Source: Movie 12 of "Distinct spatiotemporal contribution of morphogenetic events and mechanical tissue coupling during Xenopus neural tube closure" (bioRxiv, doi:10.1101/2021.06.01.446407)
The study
The authors film living frog embryos, track single cells, and use knockdowns and light-triggered contraction to ask what cell behaviours in the neural plate, and what the neighbouring surface ectoderm, contribute to neural tube closure. Two behaviours are of interest: apical constriction (a cell's outer surface shrinks) and convergent extension (cells exchange neighbours, so tissue narrows and lengthens).

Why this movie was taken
It is a zoomed region of Movie 11, a confocal recording (40X) of the caudal neural plate from stage 12.5 to stage 16; no knockdown is mentioned. The signal is Prickle2-GFP, a planar cell polarity protein, apparently shown in inverted grey (dark = more signal). Coloured spots mark manually tracked cells; some colours look alike, so colour alone may not identify a cell. Single panel, 22 frames, stated interval 12.5 min. No clock, scale bar or axis label is visible in the frames supplied; the orientation of the embryo's axes is not stated.

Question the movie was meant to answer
How do the tracked cells' neighbour relations, positions and apical outlines change over the recording, and when does each change occur?

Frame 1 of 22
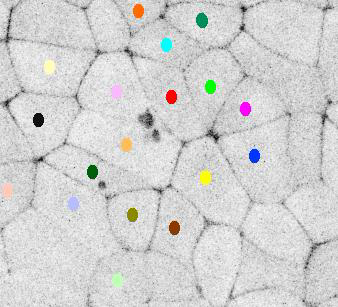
The superficial cells of the caudal neural plate form a sealed epithelium, and we look down on their apical faces. During neurulation this sheet must narrow, lengthen and fold into a tube. In earlier work on the Xenopus neural plate, Prickle2 gathers at shrinking junctions in step with actomyosin, and planar cell polarity is needed to orient that shrinkage [PMC6115189]. As junctions shrink, cells exchange neighbours, and the tissue converges and extends. Apical constriction instead shrinks each cell's outer face and helps bend the sheet. Following a marked group of cells can separate the two: neighbour exchange changes who touches whom, while constriction can reduce apical area with contacts intact.

At the start, near stage 12.5, neither process has visibly reshaped the group. The 18 tracked cells lie in a loose patch, most with broad polygonal apices and no shared direction of elongation. Prickle2-GFP is faint along most junctions, stronger at many vertices and on a few edges, with no obvious common axis, so planar polarity is not evident from this frame alone. Some contacts near the patch's centre are barely labelled, making neighbour relations there uncertain. Dense clumps lie over that region; one frame cannot show whether they belong to the cells. With the axes unstated, any later narrowing must be judged from the cells themselves.

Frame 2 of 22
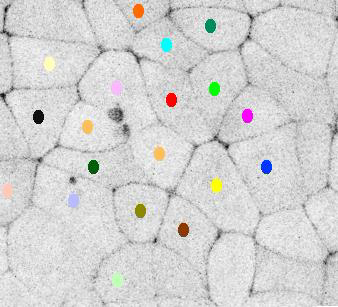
The broad cell at the patch's centre has divided: its marker has become two, with rounded daughter apices lying along the mother's long axis. The daughters have little or no visible apical contact. The cell above (light pink marker) and the cell below (dark green) extend into the gap and appear to meet there, although the signal is too faint to be certain. If they do meet, division has itself produced a neighbour exchange, probably because the neighbours followed the cytokinetic furrow inward and held their contact between the daughters. The smaller daughter apices reflect division and are not evidence of apical constriction.

Beside the right-hand daughter, the short edge the mother shared with the brown-marked cell has shrunk almost to a four-cell point, a possible start to a second exchange.

All three dense clumps shifted together, independently of the cells, so they probably lie outside the epithelium and are not Prickle2 aggregates.

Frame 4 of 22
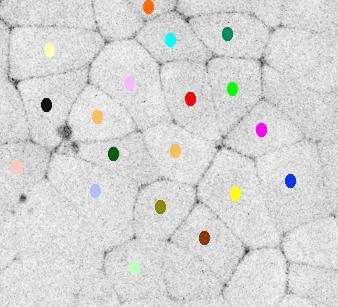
The group has begun directional rearrangement, consistent with early convergent extension. The four-cell point beside the right-hand daughter has resolved: this daughter has lost the brown cell, and the olive and yellow cells now share a short new edge. Two further exchanges are under way. The cyan–green contact is steadily shortening, bringing red and teal together, while the contact joining yellow to the red/green pair has nearly collapsed, bringing the right-hand daughter toward magenta.

The separating cells do not all move apart along one line. Cyan and green part almost exactly along the black-to-brown direction; the other two pairs part obliquely, within about 50° of it. The patch as a whole lengthens by about a tenth along that direction and narrows by about 8% across it, between lavender and teal, so local exchanges are biased rather than strictly aligned. Polarised actomyosin contraction of junctions could drive this, though outside pulling could too; Prickle2-GFP does not yet settle it. Apices show no general shrinkage, so constriction is not evident.

Between the daughters, light pink and dark green meet at most across a very short contact, so that division-linked exchange remains tentative.

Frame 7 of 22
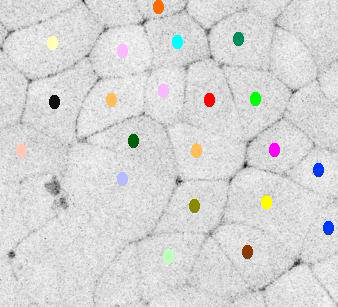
The neural plate cells keep intercalating, and both contacts that were collapsing have now been replaced. The right-hand orange daughter gained an edge with magenta by frame 5, which has since lengthened. The cyan–green contact shrank to about a point, and red and teal now share a short edge. The olive–yellow edge formed earlier has also grown, while olive–brown is shortening. Exchanges that start at different times but share a directional bias add up: black-to-brown grows by about 18%, lavender-to-teal falls by about 12%, and the group as a whole becomes roughly 15% longer and 11% narrower, as expected of convergent extension. Prickle2-GFP is now about one and a half times brighter on junctions lying across the lengthening direction than on those along it, the bias expected if planar polarity marks the junctions that shrink [PMC6115189].

Blue (by frame 6) and light pink (by frame 7) have divided, explaining their smaller apices; undivided cells show no general constriction. Light pink's daughters lie almost along the lengthening direction, blue's about 40° from it, so oriented division could add to the lengthening in places. Light pink's lower daughter now clearly borders dark green, confirming the tentative exchange between the orange daughters. The light pink daughters likewise barely touch, with left orange and cyan converging between them.

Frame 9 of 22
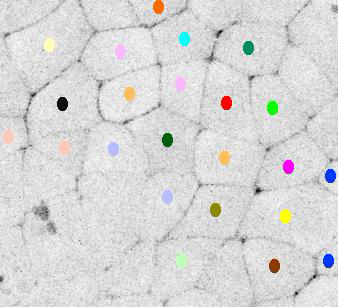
Division and junction exchange are now reshaping the neural plate together. Peach and lavender have divided by frame 8, and their smaller daughters account for the reduced apices there; undivided cells still show no general constriction. Both daughter pairs lie within roughly 30° of the lengthening direction, lavender's almost along it, so oriented division may contribute to lengthening. The upper lavender daughter gains a short edge with left orange, separating black from dark green.

Intercalation passes to new contacts. Right orange–yellow has collapsed to about a point by frame 8, bringing olive to magenta, and by frame 9 olive–brown and red–cyan have done nearly the same. Red–teal, the edge formed earlier, roughly doubles or more. Prickle2-GFP is dense at several of these converging points, which would fit planar polarity acting at shrinking junctions, but crowded membranes could also concentrate it. Lengthening continues: black-to-brown grows by about 9% and black-to-magenta by about 4%, while the group narrows by about 5–8%, so exchange and division are adding length steadily.

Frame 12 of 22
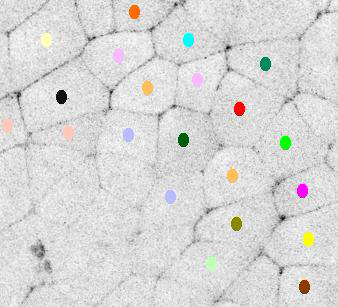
Intercalation completes several exchanges in this interval, and tissue lengthening continues. Olive–magenta, which was about a point, becomes an edge separating right orange from yellow. An unmarked cell wedges against yellow by frame 11, parting olive from brown. Light pink's lower daughter joins teal as cyan and red separate, and left orange meets cyan between the light pink daughters. Red–dark green also becomes a definite edge. Most of these separations lie roughly along the black-to-brown direction. Both blue daughters have left the field, but black-to-magenta and black-to-brown spans grow by about 10–16%. Lower lavender-to-teal shrinks only slightly, yet the tracked group as a whole narrows by roughly a tenth, so width is still being traded for length.

New contacts are not permanent: right orange–magenta, itself the product of an exchange, is now shrinking, and teal–green has nearly collapsed. Prickle2-GFP lines the black–left orange edge as it halves. This favours a link with junction shrinkage beyond vertex crowding, as reported for shrinking junctions in this tissue [PMC6115189], though correlation cannot show cause. Undivided apices change shape without general shrinkage, so constriction remains unsupported.

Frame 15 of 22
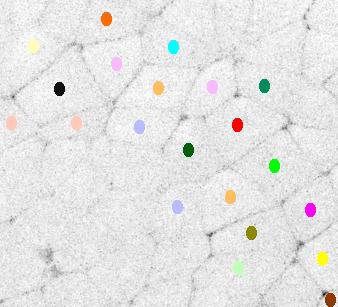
The neural plate keeps converging and extending, with a new set of junctions closing. Black–left orange, left orange–dark green and right orange–magenta have shrunk to about four-cell points by frame 13–14. This brings upper light pink toward the cells below it (right-hand peach and upper lavender), upper lavender toward lower light pink, and green toward olive, though new edges there remain unclear. Teal–green appears resolved, with red meeting an unmarked cell between them. Red–right orange roughly halves, and so does olive–yellow, itself formed by an earlier exchange.

The black-to-magenta and black-to-brown spans grow by about 8–11%, while lower lavender-to-teal falls by about 9% and the group as a whole narrows by nearly a fifth. Narrowing now slightly outpaces lengthening, but the 5–10% of area this costs is too little to claim constriction. Teal–green and red–right orange lie obliquely to that axis, so junction loss is biased rather than strictly aligned.

Prickle2-GFP marks several closing points, but its weakening by frame 15 affects the whole field and probably reflects imaging, not protein loss. General apical shrinkage is still not evident.

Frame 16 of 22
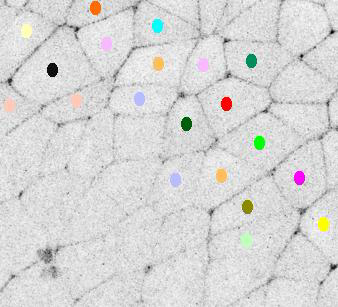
The neural plate keeps resolving junctions, with little new lengthening in this interval. Black and left orange have separated, and the right-hand peach daughter now reaches up between them to meet upper light pink, or nearly so. Upper lavender probably has a very short edge with lower light pink. Red–right orange, which was shortening, has closed to about a point, bringing dark green to green, and red now clearly borders the unmarked cell that parts teal from green.

Black-to-magenta falls by about 3% and lower lavender-to-teal by about 5%, so narrowing continues without added length. Red's apex looks somewhat smaller, but blurred earlier outlines prevent a claim of constriction.

Prickle2-GFP returns across the field, confirming that its earlier weakening was imaging. The tracked cells shift together while the dense clumps stay put, further evidence that the clumps lie outside the epithelium.

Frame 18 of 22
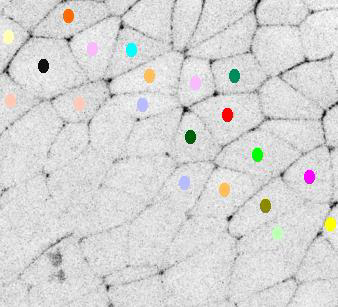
The neural plate is again converging and extending, faster than in the last interval: black-to-magenta lengthens by about 7% and lower lavender-to-teal shortens by about 17%, in both steps. Upper light pink–left orange, long at frame 16, collapses almost completely by frame 17, so cyan now reaches right-hand peach, or nearly so. The dark green–green point opens into a short edge that separates red from right orange. Dark green loses most of its contact with upper lavender and lower light pink, leaving several cells at one Prickle2-dense point, like the rosettes through which other converging epithelia rearrange.

Narrowing now outpaces lengthening, so the group seems to lose apical area, which neighbour exchange alone would not cause. Teal, dark green and black, all undivided, look roughly a fifth or more smaller, while red and green barely change, which weakens my suspicion about red. This is the first hint of uneven apical constriction, though tilting of a bending plate could also foreshorten apices.

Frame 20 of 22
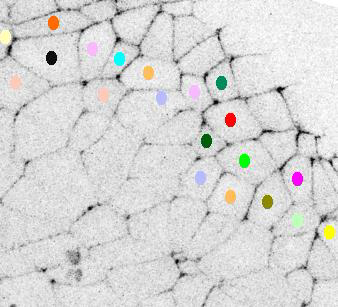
Apical shrinkage now dominates in the tracked plate, while neighbour exchange continues. Lower lavender-to-teal falls by about 18%, mostly by frame 20; black-to-magenta falls by about 5%, so the group is losing area rather than trading width for length. Undivided teal, cyan and dark green look close to half their frame 18 size, and magenta and red are also smaller, reviving my suspicion about red. Unmarked cells toward the dense clumps stay broad. Constriction confined to one population would fit, but outlines beyond teal fade by frame 20, perhaps as the sheet curves out of the imaged depth, so foreshortening may add to the loss.

The Prickle2-dense rosette opens: red appears to meet an unmarked cell, parting dark green from lower light pink. Cyan–right peach and green–olive become definite edges, while black–right peach collapses to about a point. Constriction therefore overlaps late intercalation here rather than replacing it.

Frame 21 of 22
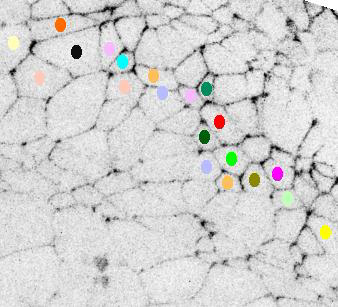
Apical constriction accelerates in the neural plate, and the tracked group now shrinks along both axes. Black-to-magenta falls by about 14% and lower lavender-to-teal by about 20% in this single step, and the patch loses about half its area, so convergent extension, which trades width for length, cannot explain it. Undivided teal and green lose about two thirds or more of their apical area, olive about half, red about two fifths and cyan about a third, whereas black loses only about a fifth and the large unmarked cell between the peach daughters stays broad.

Outlines beyond teal return, ragged but readable, and the cell bordering teal there stays several times larger than teal. Tilting should foreshorten adjacent cells similarly, so this contrast favours cell-specific constriction over my foreshortening alternative, although bending may still contribute. Contraction of the apical actomyosin network probably drives it. Actin is not shown in this view, but in the wider recording of the same embryo an actin reporter brightens about twofold or more over teal, cyan and dark green and hardly at all over black. Myosin is not reported.

Neighbour exchange has slowed but not stopped: red still appears to part dark green from lower light pink, while black–right peach has probably resolved, leaving a very short edge between upper light pink and the large unmarked cell.

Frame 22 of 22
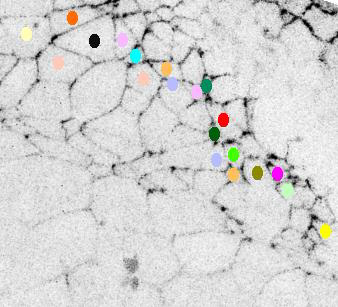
The neural plate ends the movie still constricting, nearly as fast as before. This last step is shorter, about 8 min when matched to the wider recording, and although black-to-magenta and lower lavender-to-teal each shrink by only about 4%, the tracked group loses roughly a quarter of its area, mostly by further narrowing. Shrinkage is now most obvious in magenta and light green, while teal, cyan and dark green are nearly hidden under their markers, so their final areas cannot be measured. Olive changes little. The unmarked cell below olive and right orange stays several times larger than either, again favouring cell-specific constriction over tilt alone.

Prickle2-GFP thickens into dense patches around magenta and light green, probably in part because junction membrane crowds as apices close. Outlines beyond teal and red fade again, as if the sheet were curving out of the imaged depth; bending would be the expected mechanical result of constriction. The tracked cells now border this fading region along a line parallel to black-to-magenta, probably the margin of the neural groove.

The short edge between upper light pink and the broad unmarked cell persists, so black and right-hand peach stay apart; I see no other new exchange. Overall, intercalation dominates until about frame 16, then overlaps with constriction, which dominates from about frame 20.

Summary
The neural plate first changes shape by swapping neighbours, then increasingly by shrinking apices. Times assume 12.5 min per frame, except a last step of about 8 min. Shrinking junctions bring non-neighbouring cells together, and new edges separate the former partners, mostly within about 50° of one direction, the black-to-brown line. The first exchanges resolve by about 38–75 min; further rounds continue to about 210 min, some through multicellular points, with a few later. Divisions from about 12 to 88 min create smaller daughters and sometimes rearrange neighbours. By 175 min the group is nearly twice as long and about half as wide, with its area almost unchanged; black-to-brown has nearly doubled. Black-to-magenta, oblique to that axis at first, has lengthened by nearly 40% by 212 min.

Uneven apical shrinkage is first hinted at near 212 min, when the group's area has fallen by about a fifth in 25 min. It dominates from about 238 min and is sharpest at 250 min, when both spans fall and the area halves in one step. At the end (about 258 min) black-to-magenta is only about 10% above its starting value, and lavender-to-teal (lavender's lower daughter after division) is about one third of it. Polarised, then apical, actomyosin contraction probably drives these phases, but the movie shows neither force nor myosin. Late blurring suggests the sheet is bending.

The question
The movie answers this partly: clearly for the sequence, less so for final areas. Neighbour relations change first: olive–yellow forms by frame 4, red–teal and right orange–magenta by frame 7, light pink–teal by frame 12, and green–dark green by frame 18. Positions converge and extend steadily from the first frames to about frame 15. Undivided apices show no general shrinkage through frame 15; smaller daughters reflect division. Shrinkage is suggested at frame 18 and strong at frames 20–22. Exchanges become rare then but do not quite stop: cyan–right peach and green–olive become definite by frame 20, and upper light pink probably meets a broad unmarked cell by frame 21. So the phases overlap at frames 18–20, with constriction increasingly replacing exchange. Markers hide several final apices and curvature may foreshorten cells. The lengthening direction runs parallel to the margin of the late groove, so it is probably anteroposterior, though the axes are not stated.

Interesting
1. Constriction is patchy. Teal, cyan, green and magenta shrink strongly, while black and broad unmarked neighbours do so much less. In the wider recording of this embryo an actin reporter rises over teal, cyan and dark green but hardly over black, which favours real constriction over tilt. Mixed constricted and expanded apices are known in the folding Xenopus neural plate [PMC10733383]. I am fairly confident of the contrast, less so of its cause: distinct cell populations, or earlier constriction at a hinge. Three-dimensional segmentation with myosin and neural or ectodermal markers would test it and correct for tilt.

2. Division can exchange neighbours. Orange and light pink daughters barely touch as neighbours enter between them, so cytokinesis may aid intercalation. Light pink and lavender also divide nearly along the lengthening direction. The separation is clear by frame 7; its contribution to extension is uncertain. Blocking division after gastrulation and measuring exchange rate and tissue strain would test it.

3. Prickle2-GFP becomes about 1.3–1.6 times brighter on junctions lying across the lengthening direction between frames 4 and 14, somewhat more than the actin reporter does in the wider recording. It gathers at several closing junctions, then in dense patches around constricting cells. The first pattern fits Prickle2 enrichment at shrinking junctions in this tissue [PMC6115189]; the late patches may merely reflect crowded membrane. Confidence is moderate for the first and low for the second. Ratio imaging against a membrane marker, with myosin, would separate enrichment from crowding; local Prickle2 loss in mosaic embryos would test need.

